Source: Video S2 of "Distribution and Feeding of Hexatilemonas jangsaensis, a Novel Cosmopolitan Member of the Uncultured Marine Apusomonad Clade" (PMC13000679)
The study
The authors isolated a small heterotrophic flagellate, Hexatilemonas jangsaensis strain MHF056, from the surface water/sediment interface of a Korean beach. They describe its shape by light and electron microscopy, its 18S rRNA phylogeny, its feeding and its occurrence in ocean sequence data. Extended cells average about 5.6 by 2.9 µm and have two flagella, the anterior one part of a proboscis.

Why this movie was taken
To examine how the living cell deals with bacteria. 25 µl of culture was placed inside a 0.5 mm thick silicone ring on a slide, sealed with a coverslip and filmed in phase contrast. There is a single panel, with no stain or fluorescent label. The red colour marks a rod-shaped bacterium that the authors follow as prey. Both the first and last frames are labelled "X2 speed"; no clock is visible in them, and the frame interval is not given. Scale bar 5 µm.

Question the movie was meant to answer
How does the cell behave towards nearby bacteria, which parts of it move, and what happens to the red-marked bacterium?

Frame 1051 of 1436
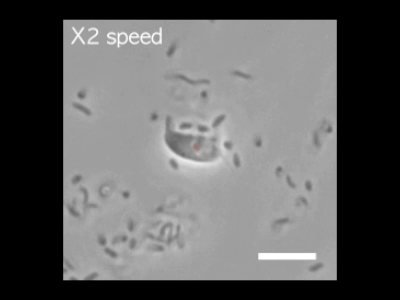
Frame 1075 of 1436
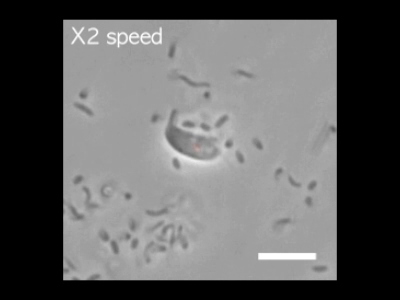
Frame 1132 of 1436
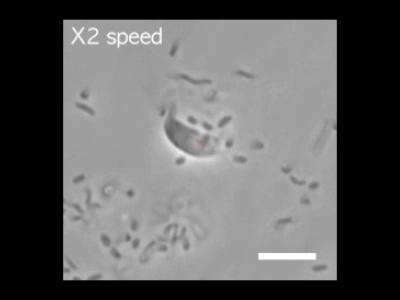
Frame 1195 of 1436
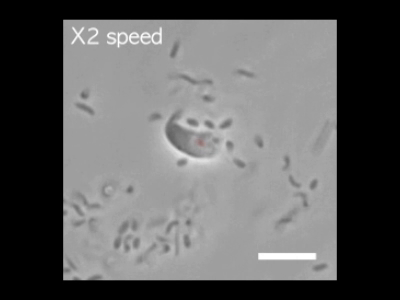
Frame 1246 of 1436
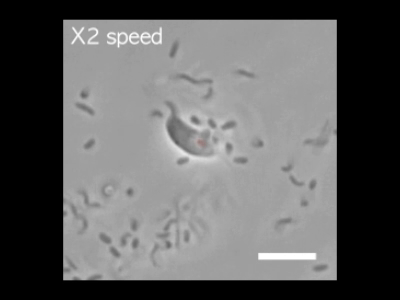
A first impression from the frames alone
The internal prey appears to turn steadily in one direction after entry. In the frames, the mark's long axis is roughly perpendicular to the feeding face at 955-1025, oblique at 1132-1195, nearly parallel to the body axis at 1312-1327, and tilted the opposite way at 1394-1435. That is one continuous sense of rotation of about 90 degrees or more, larger than the slight tilt of the body over the same span. The notes track depth but not this orientation. Inference: a rod pinned across an open pocket should keep its angle, whereas a rod freed into a fluid-filled vacuole or carried by cytoplasmic flow can turn, so orientation may be a better sign of closure than depth. Caveat: the mark is an annotation. It is compact at 1075, 1230 and 1271, and was probably re-placed near 1084.

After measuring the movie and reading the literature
Eaten bacterium's apparent turning comes mainly from its label
In the one feeding event filmed, the red label on a swallowed bacterium swings by about 100 degrees, but mostly in four abrupt steps, and the faint object beneath it is not shown to turn steadily in one direction.

The decisive tests cannot be run: untinted original video, a membrane or pH dye, and a second feeding event. Everything here concerns one cell eating one bacterium.

The small flagellate draws a marked bacterium into its body at about frames 920-975. The first reader saw the red mark then turn steadily and suggested that turning signals a closed vacuole.

The mark does change angle, from about 92 degrees (976-1039) to 191 degrees (1339-1435), while the dorsal body edge stays within 165-169 degrees. A straight line explains 82% of this. But the change is concentrated in four steps, near frames 1042, 1084, 1276 and 1336, summing to 91 degrees, with flat or reversed stretches between and a gentle final drift. All four exceed the 95% level of ordinary fluctuation in both angle and position; only two exceed its maximum in each. At 1078-1081 the mark is missing and returns 0.53 µm away. Interior texture moved the same way by about half that distance, so the jump partly catches up with real motion. I found no proof that the mark changed object. Re-placement at intervals fits this pattern; that it was done by hand is inferred.

With the tint subtracted, the object's angle agrees with the mark within 8 degrees while the prey is outside at 127-500, but already fails in the pocket at 775-880. Inside the cell they agree within 15 degrees in 3 of 8 windows, including both after 1336, where both drift the same way. The other windows wander. Implanted rods were recovered with median error 8-15 degrees but with a long tail. So steady rotation of the prey is not demonstrated; irregular turning by tens of degrees is not excluded.

The proposed meaning also lacks support. One bacterium outside the cell clearly turned by more than 90 degrees, passing end-on, and 3 of 4 tracked external rods turned by at least 25 degrees. Turning is therefore not specific to an enclosed rod, and closure itself was not seen.

The paper describes enclosure in a pocket and transport inside; no passage read mentions orientation. Figure 3A ends at about frames 1060-1075, before the jump; Figure 1I only labels a food vacuole. The general idea, cargo rotation reporting enclosure, is known for gold nanorods in clathrin pits (PMC5638882), and phagosome rotation tracks degradation in macrophages (PMC9512794). Video S1 shows gliding and cannot test it.

Conclusion: the annotation turns; its steadiness is probably an effect of how it was placed (0.65). Whether this bacterium itself turned remains open.

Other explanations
1) Real, irregular turning or tumbling of the prey, sampled coarsely by the mark. For: interior really moves at 1057-1111; bright-rimmed clearing with a dark object at about 1016-1064; mark 183 to 199 and raw 179 to 31 (=211) after 1336. Against: raw angle is weakly defined and biased by neighbouring blobs. 0.22 as main cause.
2) Real steady rotation of about 100 deg. For: mark endpoints and R2 0.82. Against: flat or reversed plateaus, raw wander. 0.08.
3) Whole-body tilt. For: ventral face changes by up to about 36 deg. Against: dorsal edge constant within 4 deg, ventral change not monotonic. 0.05.
On the proposed meaning (turning = closure): a bacterium still outside the cell clearly turns by more than 90 deg, passing end-on at 1120 (1 rod checked by eye). Of 4 external rods tracked, 3 turned by at least 25 deg; the fourth track may have switched objects and is not counted. So turning is not specific to a closed vacuole; closure was never seen directly.

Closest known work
Nearest opened: PMC5638882. Gold nanorods entering A549 cells show slow directed orientation changes while enclosed in clathrin pits and resume active rotation after scission. Same: cargo orientation reporting enclosure. Different: nanorods, clathrin, human cells, measured orientation. PMC9512794 (opened): phagosome rotational velocity in macrophages scales with degradation; engineered 1 µm cargo. PMC13000679 (opened): the same event, no orientation. My searches (titles and abstracts of open papers only) found no study of prey turning in a protist vacuole. Left as new: nothing established; only the untested possibility of modest turning in an apusomonad.

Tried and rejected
Withdrawn from my first draft: (a) that the mark hopped to a dark blob already at (200-203,140): that blob is tracked from (201,139) to (208,140) while the mark goes to (200,142); (b) that nothing inside moved across the jump: template matching and optical flow show 2-4 px of same-direction motion. Patch rotation was not measured. Gaussian-window moment angle: scattered, dominated by neighbouring blobs. Hessian sigma 2 and 2.5: disagree more with the mark; implant errors at sigma 2 are 13-31 deg, so sigma 1.5 was preferred, the scale kindest to the claim. First implants, laid over existing structure: errors 21-31 deg. Threshold body segmentation lost the pale rear. Splice check: no zero-difference frame pairs and no large outlier.

